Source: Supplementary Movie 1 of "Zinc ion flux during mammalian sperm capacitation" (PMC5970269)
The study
The authors follow zinc ions in mammalian sperm during in vitro capacitation (IVC), the maturation that prepares sperm to fertilize, using image-based flow cytometry and microscopy, mainly in domestic boar.

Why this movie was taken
To compare sperm movement in the authors' IVC medium with that in a commonly used one. Live sperm, very probably boar (the legend names no species), are filmed by grey differential interference contrast; no fluorescent marker is shown. Three panels side by side: left, "Non IVC", a non-capacitating control (control medium is TL-HEPES without added calcium chloride); middle, "Experimental IVC", with 2 mM sodium bicarbonate, 5 mM pyruvate, 2 mM calcium chloride and 2% albumin; right, IVC medium with 15 mM sodium bicarbonate. Middle and right are at 30 min of incubation; the left panel's time is not stated. Output is 30 frames per second; many frames are repeats. No clock; scale bar at lower right, length not stated.

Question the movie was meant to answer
How do sperm swim in each of the three media, and does the type of movement differ between them?

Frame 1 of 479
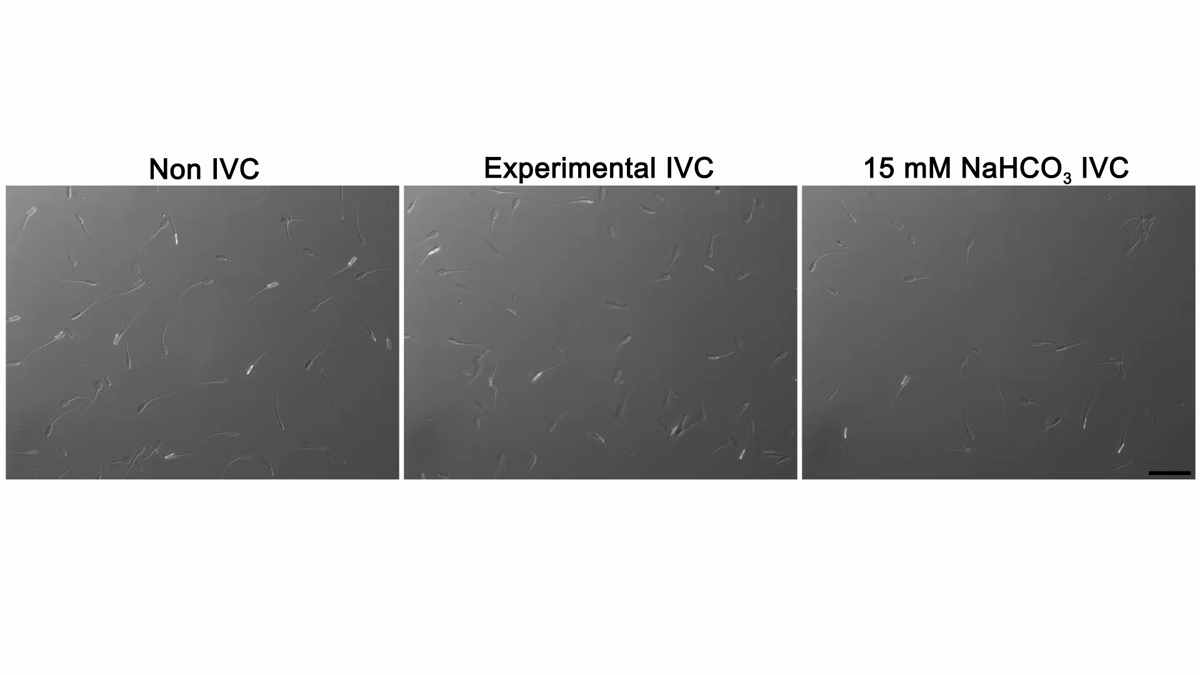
Each sperm is a stripped-down swimmer: a flat, paddle-shaped head carries the DNA and acrosome, a mitochondria-packed midpiece lies behind it, and a long flagellum bends as dynein motors slide its microtubules. In mammalian sperm generally, bicarbonate activates soluble adenylyl cyclase, raising cAMP and PKA activity and quickening the beat. Calcium entering through CatSper channels can deepen and skew the bends into hyperactivation, while albumin draws cholesterol from the membrane. Zinc probably restrains this switch, partly by blocking proton channels. The comparison asks how swimming differs between control medium and capacitating media with 2 or 15 mM bicarbonate.

In this first instant the sperm are mostly separate and structurally intact in all three media. Control cells show long, smoothly curved flagella, without the tight hooks expected of strong hyperactivation. Broad heads lie face-on, whereas narrow, bright ones are probably edge-on or tilted, as a rolling sperm would present. In 2 mM bicarbonate many tails are hard to follow, perhaps because they are beating quickly or lie out of focus. The 15 mM field holds fewer sperm, some grouped together, which may reflect sampling or sticking. A single frame cannot show who is swimming, so motility remains open.

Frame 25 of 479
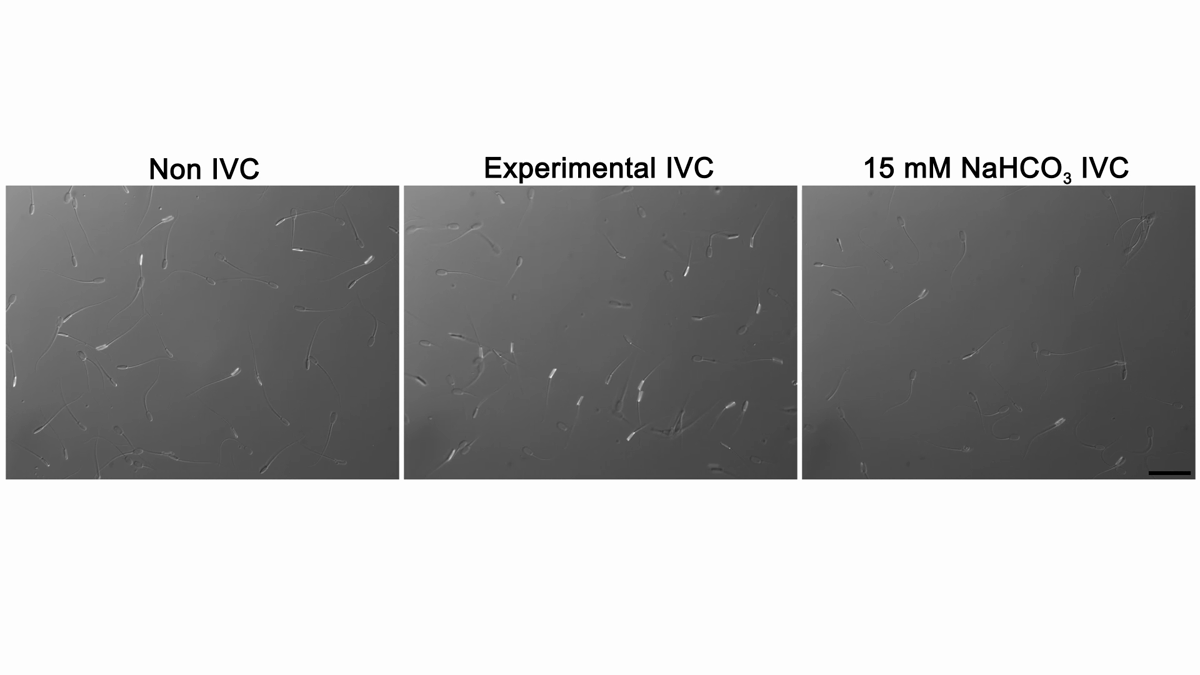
Sperm are already swimming in all three media, so motility does not require capacitating conditions. Over about 0.8 s of playback, many control cells change place and heading while their flagella keep long, shallow curves. Basal cAMP and ATP probably suffice to drive their dynein; capacitation would change the beat rather than start it.

In 2 mM bicarbonate, many sperm also relocate, and narrow bright heads come and go as others show their broad face, consistent with cells rolling about their long axis. A few remain in place, including a tangled group whose tails shift around a fixed position, so they are probably stuck to the glass or to each other while still beating.

In 15 mM bicarbonate, the grouped sperm persist in place, but free cells bend deeply as they swim. One can be followed for about 0.5 s: its tail goes from hooked to nearly straight and back to a J-shaped bend, while its heading turns from one side of the field to the other along a curved path. Large, uneven bends with a turning path are what hyperactivated porcine sperm are expected to show (PMC9019019), so this cell is a candidate; its beat is sampled too sparsely to settle it.

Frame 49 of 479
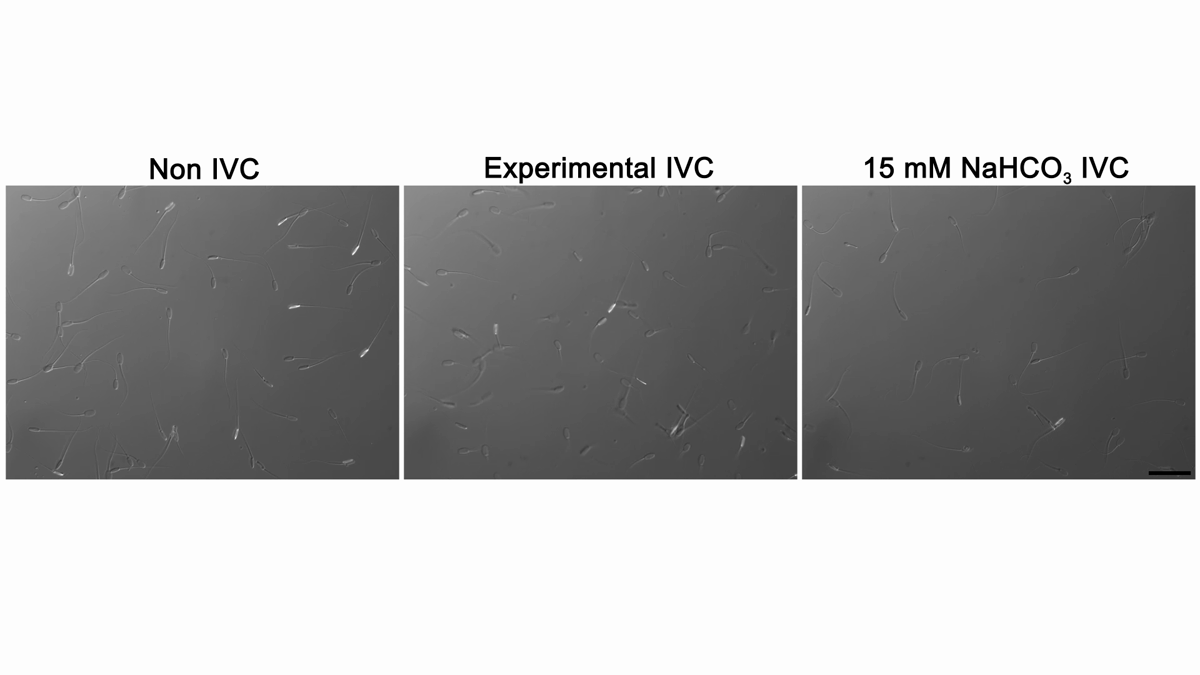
Two populations now separate in every medium: free swimmers and sperm held in place while their tails still work. In control medium, most cells travel on with gently arched flagella, but a few, including a pair with touching heads, keep their positions, so attachment does not require capacitating medium.

In 2 mM bicarbonate, free cells are replaced between successive views, while the tangled group persists with its tails rearranged. A second cluster stays put through most of the interval, with heads fanned around a shared point. Albumin-driven membrane remodelling could make heads stickier, but chance contact or glass adhesion would look the same.

In 15 mM bicarbonate, the group stays locked, and one lone sperm repeatedly brightens and dims at nearly the same spot, probably as its tethered head rocks under a beating flagellum. Another, beside the group, keeps its head in place while its tail lashes and swings round by about a quarter turn, so dynein is generating force there without forward travel. Free cells nearby again show hooked tails that straighten within a few tenths of a second. These are deep, active bends, but whether they amount to hyperactivation is still uncertain.

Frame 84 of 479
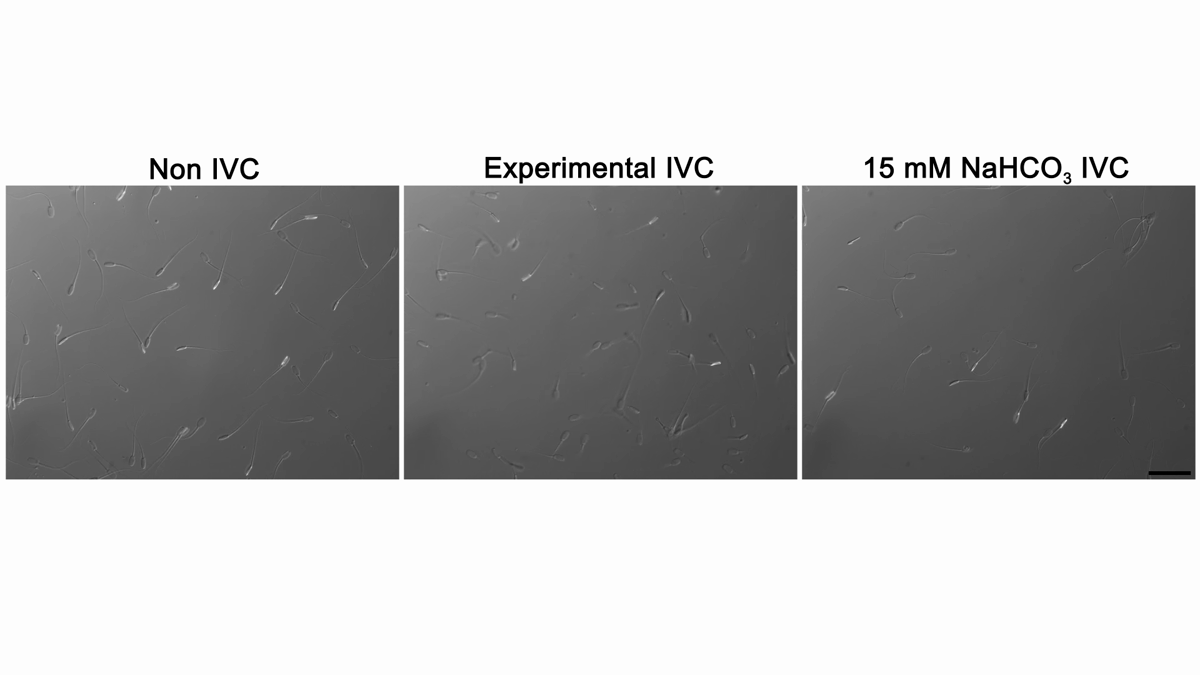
Control sperm combine slow progression with head rolling. One cell near mid-field appears to advance a few head lengths over about 1.2 s of playback, its head changing from broad and faint to narrow and bright, as a flat head would when the body rotates. Others stay anchored: the pair with touching heads persists, and another sperm beside a curved tail repeatedly brightens and dims in place, so its flagellum probably still rocks the head. My earlier statement that most control cells travel on was too strong; a sizeable share barely progress.

In 2 mM bicarbonate, the tangled groups remain while free heads between them move more than twice as far as free control heads in the same time, many without a traceable outer tail. Fast beating from cAMP-PKA signalling could explain both.

In 15 mM bicarbonate, one sperm beside the upper group is held by its head and swings its beating tail through roughly half a turn. A second, stuck to the side of a bright, stiff-tailed sperm, also sweeps its tail through more than half a turn in the same sense. In human sperm tethered by the head, an uneven beat makes the cell rotate about its anchor (PMC5680276), and the same probably applies here. Free cells swim elsewhere in the field.

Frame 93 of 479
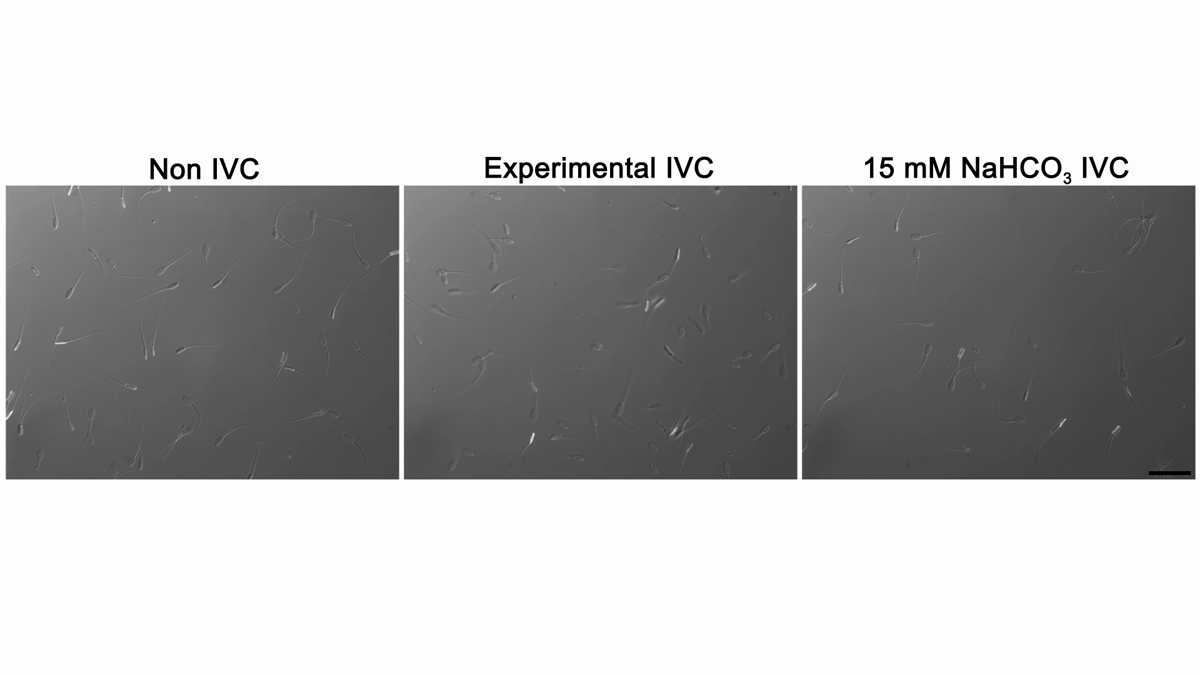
Many control sperm are working their flagella against an anchor rather than swimming. Over about 0.3 s of playback, several heads keep their positions while switching between broad, faint and narrow, bright, so the attached cells still roll or rock; one goes broad, narrow, then broad again as its tail changes from nearly straight to curved. Two heads that met in a V end slightly apart with tails almost parallel, so that contact was loose. Nearby, tails form a near-circle, but overlapping flagella could produce it, so it is not evidence of hyperactivation.

In 2 mM bicarbonate, more of the scattered heads are replaced between views, hinting at freer swimming, perhaps from cAMP-driven beating. Less adhesion could do the same: albumin commonly reduces sperm sticking to glass, so I favoured sticky heads too readily earlier. In 15 mM bicarbonate, free cells also turn over, while the group and one bright cell stay put.

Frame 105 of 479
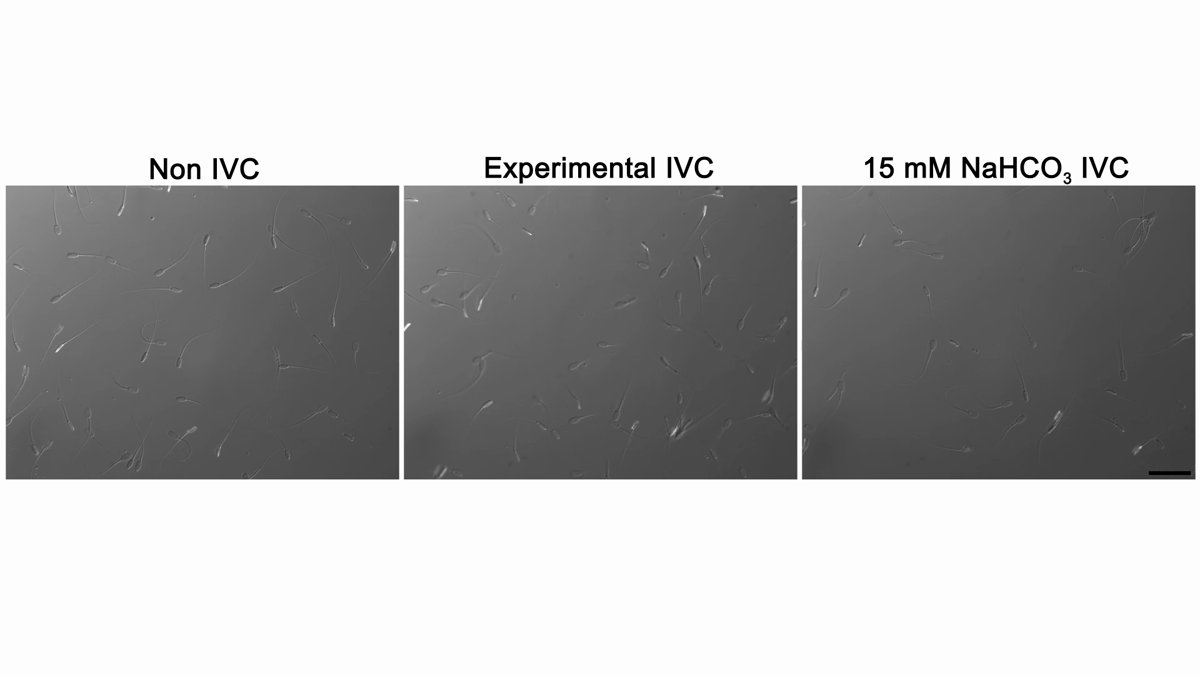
The contrast between anchored and travelling sperm sharpens, most clearly between control and 2 mM bicarbonate. In control medium, many heads hold position over about 0.4 s of playback while their tails swing; one long-tailed cell keeps its head in place as its flagellum straightens from a broad arc. The near-circle of tails has broken up, supporting overlap rather than a fixed, hyperactivated curl.

In 2 mM bicarbonate, free heads shift by half a head length or more in each tenth of a second, against about a third in control, and bright edge-on heads keep appearing elsewhere, consistent with progressive swimming and rolling. The fanned cluster persists with its tails rearranged, and a nearby sperm barely moves behind a nearly straight tail, so that cell may be weak or immotile. In 15 mM bicarbonate, the group and a bright cell stay put as free sperm turn over, several with strongly arched or hooked tails.

Bicarbonate-driven cAMP may favour travel in 2 mM, but reduced adhesion from albumin remains equally plausible. New images come only about ten times per second, too few to resolve the beat, so displacement can be compared between media but beat frequency cannot.

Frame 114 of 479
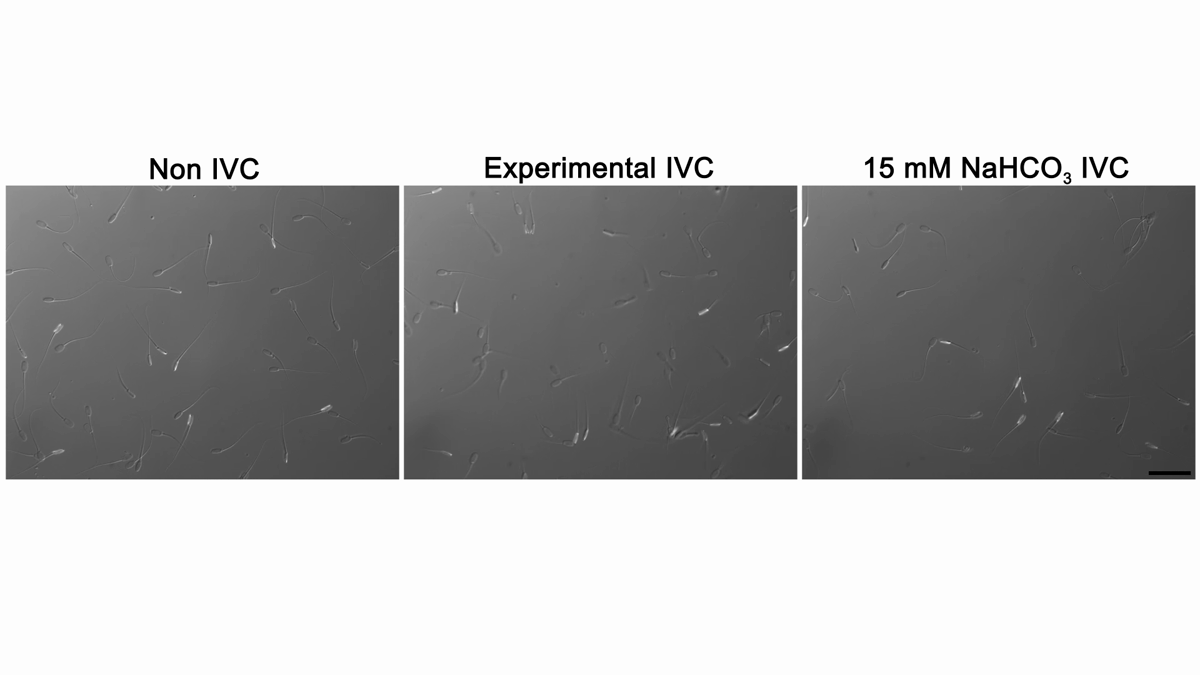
Individual sperm in 2 mM bicarbonate split sharply into travellers and stationary cells. Over about 0.3 s of playback, free heads turn over across the field while the fanned cluster, the tangled group and several single sperm hold position. I understated those single anchored cells earlier. One stationary cell keeps nearly the same curved tail throughout, so it is probably immotile or stalled. That kind of fixed bend would not signal hyperactivation, which needs repeated, dynein-driven, asymmetric bends. Two heads also end side by side with roughly parallel tails, either in brief contact or crossing at different depths.

Many control sperm still rock in place, their heads brightening as they turn while the tails change shape. In 15 mM bicarbonate, a near-stationary head brightens, dims and brightens again ahead of an arched tail, consistent with tethered beating. The upper group persists as free cells turn over, and some of these show the opposite of a fixed bend: their tails form deep C-shaped arcs that change from one image to the next. Travel still looks commonest in 2 mM, whereas deep active bending is easiest to see in 15 mM.

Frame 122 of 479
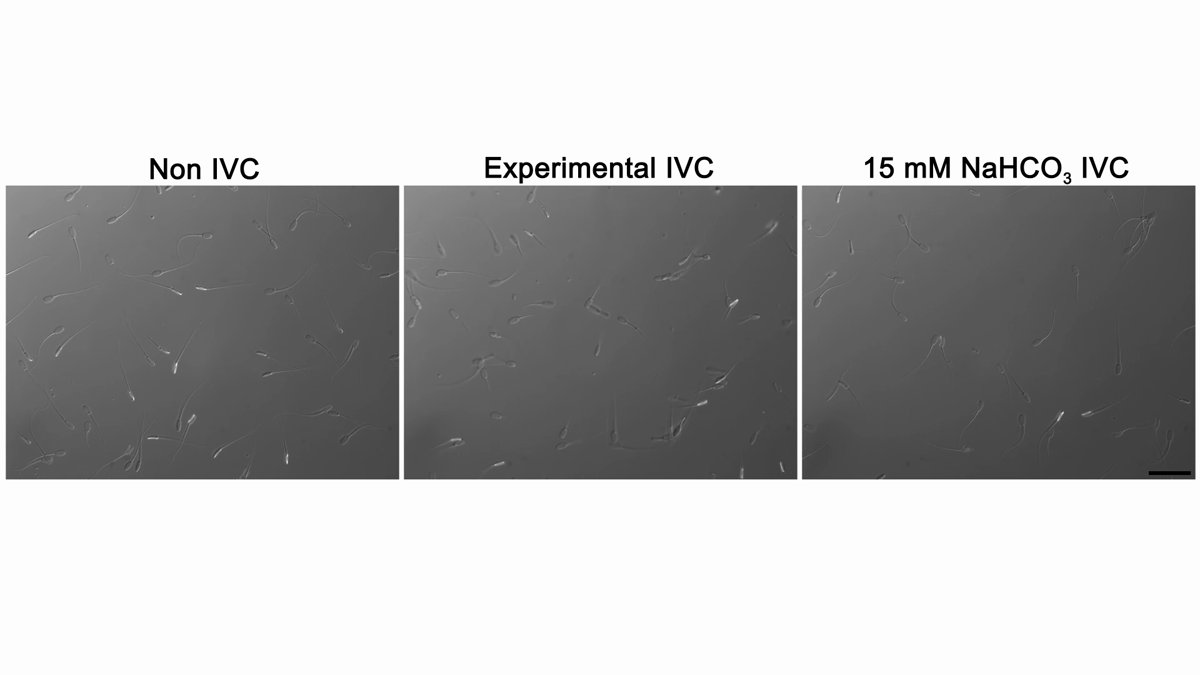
In 2 mM bicarbonate, free sperm keep travelling and rolling while forming brief contacts and holding a few anchored clusters. The two side-by-side heads have gone after about 0.3 s of playback, so they met or crossed only briefly, rather than being stuck together. Other heads have since formed a V mid-field, and several sperm now lie beside the fanned cluster. Chance encounters among active swimmers would explain this, though the cluster may also hold some of the arrivals. One head changes from narrow and bright to broad with almost no displacement, which fits rolling faster than it advances.

Control sperm still often rock in place, their heads flattening or brightening near fixed positions. In 15 mM bicarbonate, most of a bright trio disperses, while the upper group persists and the tethered, arched-tail cell turns its head without leaving. A free cell curls its tail into a near-loop and then a hook as it passes, and the sperm held by its head beside the group has brought its tail a full turn back to where it pointed about 3 s earlier. The difference between control and 2 mM lies in how far cells travel; in 15 mM it lies also in how strongly they bend.

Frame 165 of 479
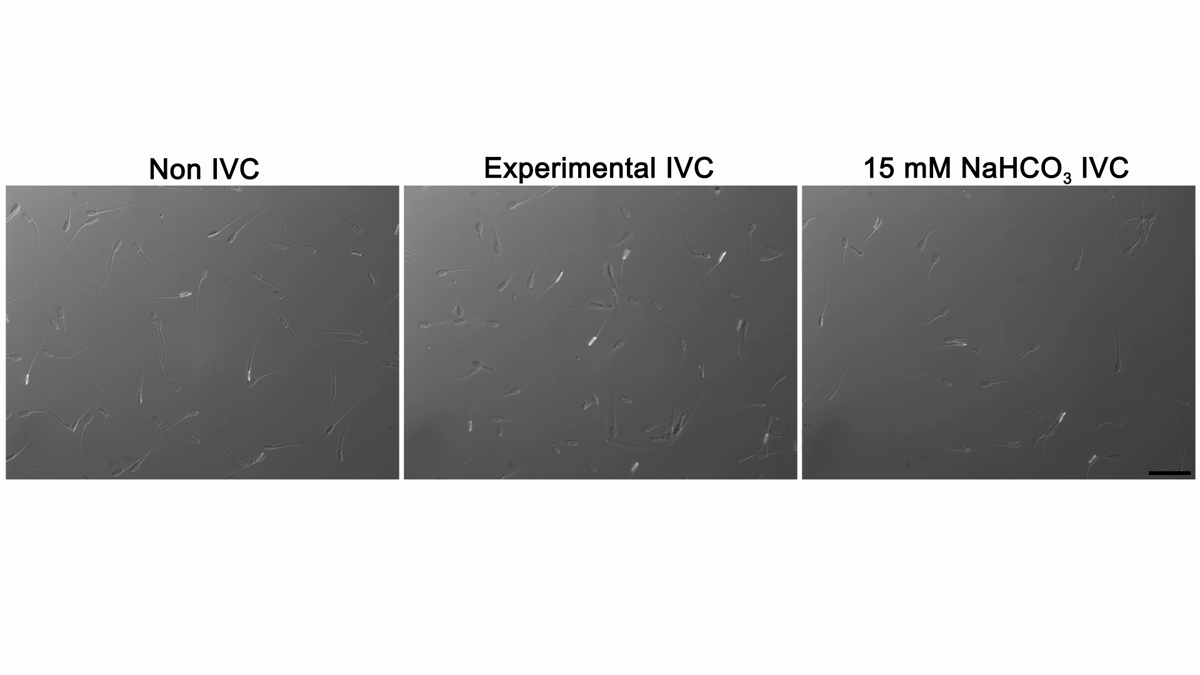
In 2 mM bicarbonate, swimmers stream past a small fixed population rather than being captured by it. Over about 1.4 s of playback, the extra sperm beside the fanned cluster mostly leave, so those contacts were passing. The cluster's core keeps almost the same straight, angled tail outline throughout; some of those cells are probably immotile, not tethered and beating as I had suggested. The mid-field V also needs revising: one head appears to stay there while neighbours change around it, probably a stuck sperm being passed by free ones.

Control sperm drift more than I had implied: over this longer interval most heads have new positions, still ahead of gently arched flagella. Slow, low-amplitude dynein-driven progression therefore fits many better than firm anchoring.

In 15 mM bicarbonate, the upper group and one straight-tailed cell stay put. The bright stationary sperm keeps nearly the same arched tail, so it is probably immotile, but a neighbour stuck to its side sweeps its own tail through about one full turn. The cell held beside the group swings through another half turn in the same sense. Turning one way under a steady beat points to an uneven flagellar stroke, although the nearby glass could also set the sense.

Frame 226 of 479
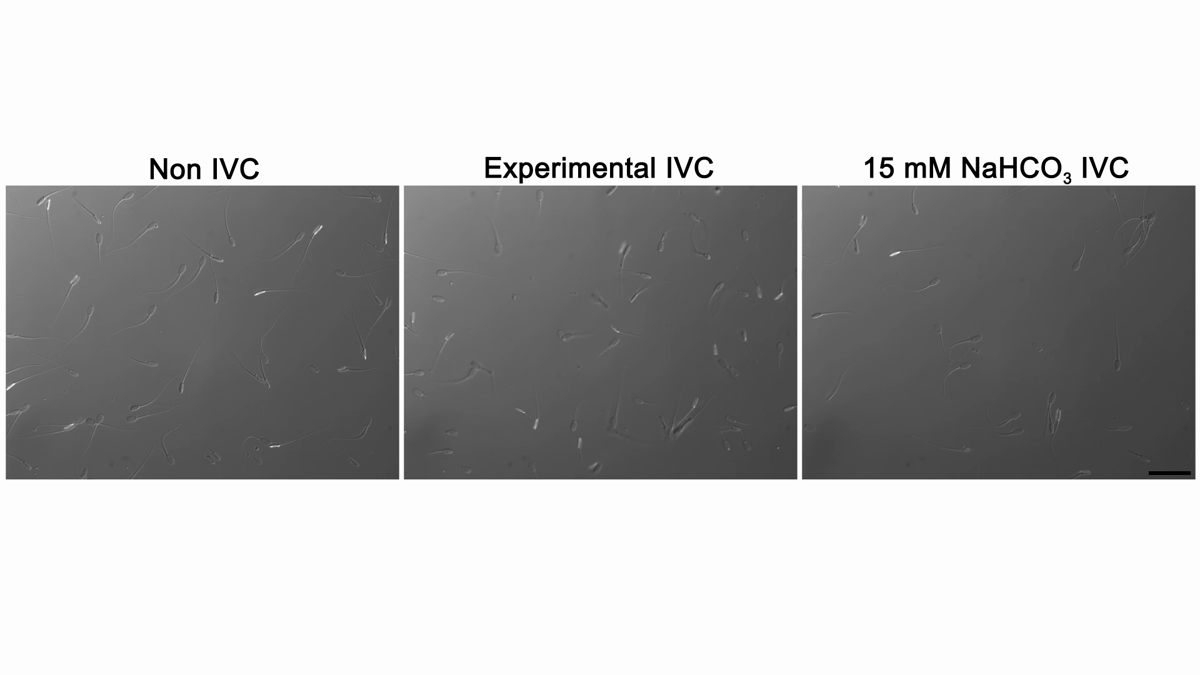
Control sperm can bend their flagella more deeply than I described: over about 2 s of playback, while most heads take new positions, several tails briefly form U-shaped arcs or near-loops, alongside many shallow ones. "Low-amplitude" was therefore too general for this medium. These may be turning or partly restrained cells, or two tails overlapping. Similar curves appear on different sperm rather than being followed through repeated beats on one, so they do not establish hyperactivation. One control head stays almost in place as its tail swings between arc and straighter line, showing dynein working against an anchor.

In 2 mM bicarbonate, free heads still turn over past the same few stationary sperm. Their short, narrow profiles and poorly visible tails remain consistent with rolling, vigorous swimming, but not proof of it.

In 15 mM bicarbonate, the bright stationary sperm keeps its place and its tail shape, while the neighbour stuck to it goes on sweeping its tail round. Another sperm has settled beside them and stays, so an immotile cell here seems to hold some of those that meet it. The cell anchored beside the upper group turns through about one full circle. The group and several single sperm remain stationary.

